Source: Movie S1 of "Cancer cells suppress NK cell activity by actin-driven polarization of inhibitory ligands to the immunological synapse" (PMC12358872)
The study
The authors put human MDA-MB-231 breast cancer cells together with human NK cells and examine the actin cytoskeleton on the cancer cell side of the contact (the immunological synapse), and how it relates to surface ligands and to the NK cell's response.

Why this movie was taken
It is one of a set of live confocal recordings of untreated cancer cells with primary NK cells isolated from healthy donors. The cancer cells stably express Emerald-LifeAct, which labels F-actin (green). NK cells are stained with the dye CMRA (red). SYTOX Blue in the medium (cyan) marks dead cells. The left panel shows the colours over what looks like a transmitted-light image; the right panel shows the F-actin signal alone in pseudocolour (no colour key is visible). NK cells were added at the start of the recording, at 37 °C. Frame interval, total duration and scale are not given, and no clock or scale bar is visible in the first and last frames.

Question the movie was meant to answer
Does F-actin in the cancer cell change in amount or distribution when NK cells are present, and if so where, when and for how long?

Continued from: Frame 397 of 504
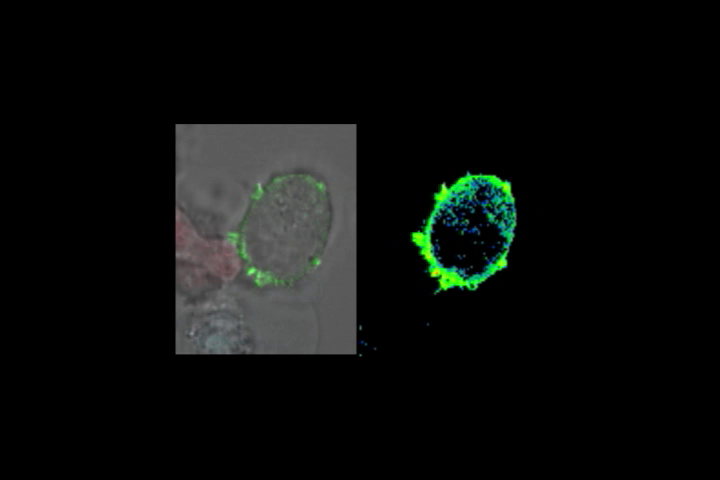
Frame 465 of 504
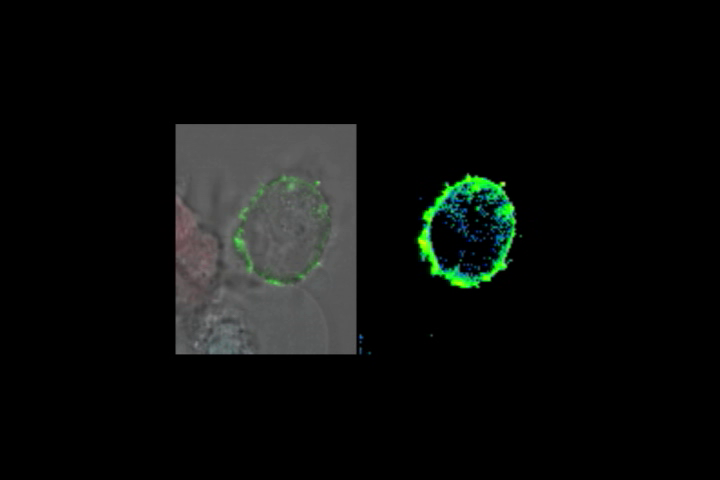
The cancer cell rebuilds F-actin on the flank facing its NK partner, at first across a gap, then largely dismantles the layer as that NK cell withdraws. By frame 402 the NK tip has pulled back, yet by frame 408 the thinner rim between knob and tuft has refilled into a thick pad, the most extensive on this flank so far, while a gap still separates it from the NK cell. The apparent clearing at frame 397 was therefore brief, and refilling followed release, as if contact had been excluding actin. At frame 420 LifeAct signal is packed into a compact focus opposite the tip of the elongated, returning CMRA-stained NK cell. As the NK cell broadens against the flank at frame 431, the focus flattens into a dense band, consistent with assembly under pressure.

By frame 442 the middle has thinned between two edge foci, suggesting redistribution. From about frame 435 the NK cell backs off steadily; the band partly smooths at frame 454, and by frame 465, across a clear gap, its signal has fallen by more than half and only a small wedge remains. This ties the layer to a nearby NK cell, but frame 408 shows that touch is not needed at the moment of strongest assembly, and one sequence cannot prove cause.

A bright internal spot near the opposite pole, from about frame 411 to 463, is probably an actin-coated vesicle. The neighbour's dome swells further, while the LifeAct-bright cell shows no SYTOX signal.

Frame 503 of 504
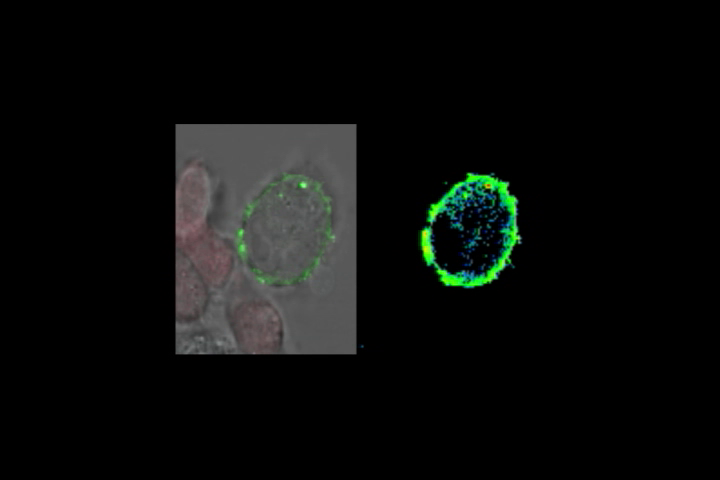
The cancer cell partly rebuilds its F-actin layer as the NK cell returns to the outer flank, then lets it shrink although the NK cell stays close. The remaining wedge fades to a tuft by frame 471. As the CMRA-stained NK cell advances across the gap from frame 473, the tuft brightens, becomes spiky by frame 478, then flattens by frame 484 into a dense pad facing the NK cell's blunt tip. LifeAct signal stays high at frame 490, at about half the level of the frame 431 layer.

By frame 503 only two foci in a narrower strip remain, with the NK cell as near as at any point in this return. The rebuilding strengthens the case for a local response, probably new polymerization, but the shrinkage shows that NK proximity alone does not hold the layer. Spikes also form on the far flanks at frames 473–484, and a second NK cell passing close to the pole at frame 497 draws no comparable layer.

The neighbour's dome collapses between frames 484 and 490, consistent with rupture of a swollen bleb on a dying cell, and NK cells move into its place. The LifeAct-bright cancer cell ends without SYTOX signal: it has survived repeated contacts with transient actin layers, though whether actin protected it remains untested here.

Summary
The cancer cell repeatedly builds and remodels F-actin on the side facing NK cells, and survives to the end without SYTOX signal. It starts with a thin, nearly even cortex (frame 1). Early tufts come and go (frames 27–80), then a broad LifeAct crescent forms as NK cells gather (frames 99–128), about 2.5–3 times the opposite pole per length of cortex, and halves by frame 133. From about frame 138 to 250 bands, wedges and spikes replace one another at the NK-facing pole, but for much of this time the opposite pole is nearly as rich, so the cell is mostly weakly polarized. From about frame 253 to 488 it is strongly polarized, mostly 3–6 times the opposite pole, with the strongest cap at frames 263–271. After frame 292 actin shifts to the outer flank, following an NK cell. There it thickens beside that NK cell (frames 356–454, with a gap around 402–408), nearly vanishes as it withdraws (465–471), partly returns with its approach (473–490) and shrinks by frame 503 although the NK cell stays close. The likely mechanism is local polymerization combined with cortical flow and contraction, none of which is measured separately here. A granular, weakly labelled neighbour gains a lasting SYTOX patch around frames 267–277, swells from about frame 349, and its dome collapses between frames 484 and 490, consistent with death.

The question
The movie answers it partly. F-actin clearly changes in distribution and rises locally, up to about five times its starting level on the NK-facing side. The more than two-fold enrichment over the opposite side used to define an actin response in CLL cells [PMC8181408] is met around frames 104–128 and, almost without a break, from about 253 to 488. The movie holds 106 distinct images for about five frames each, so individual structures last roughly one to eight images and fast steps are unresolved. If the interval matches Movie S2, where a contact of about 1 h fills much of 67 images, one image is probably a minute or somewhat more. The link to contact is imperfect: actin lies beside an NK contact at frames 143 and 232, is strong across a gap at frames 263 and 408, shrinks beside a near NK cell at frame 503, and also forms at the opposite pole. Over frames 330–503 the NK gap and flank LifeAct show no overall correlation. One plane of one cell, with no NK-free control, cannot establish total F-actin, cause or exact duration.

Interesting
First, the cortex sometimes thins under an NK cell while actin thickens beside it (frames 143, 232, 283, 397), and refills after release (frames 249–258 and 402–408). This could be local clearing or mechanical displacement; confidence is moderate for the pattern, low for the mechanism. Fast 3D imaging with a membrane marker, and pressing with inert beads, would separate these.

Second, the cell passes from two active poles to one. The opposite pole is richest around frames 138–190 and again at 243–248, then falls below its starting level and stays low while the NK-facing layer persists. Frame by frame the two poles do not trade off, so simple competition for actin is not supported; a slow change in cell polarity, spontaneous or driven by NK contact, fits better. Confidence is moderate for the switch, low for its cause. Tracking both poles with and without NK cells, and inhibiting Arp2/3 or formins, would test it.

Third, the weakly labelled neighbour probably dies while the LifeAct-bright cell survives. In the study's Movie S4 a cell described as lacking actin remodelling dies after NK contact, and in other work synaptic actin goes with breast cancer cell resistance that is lost when CDC42 or N-WASP is silenced [PMC10585106]. Here the neighbour was already granular at the start, so low actin may be a result of damage, and confidence is low. Tracking many pairs with calibrated LifeAct, perforin-deficient NK cells and a granzyme reporter would test this.

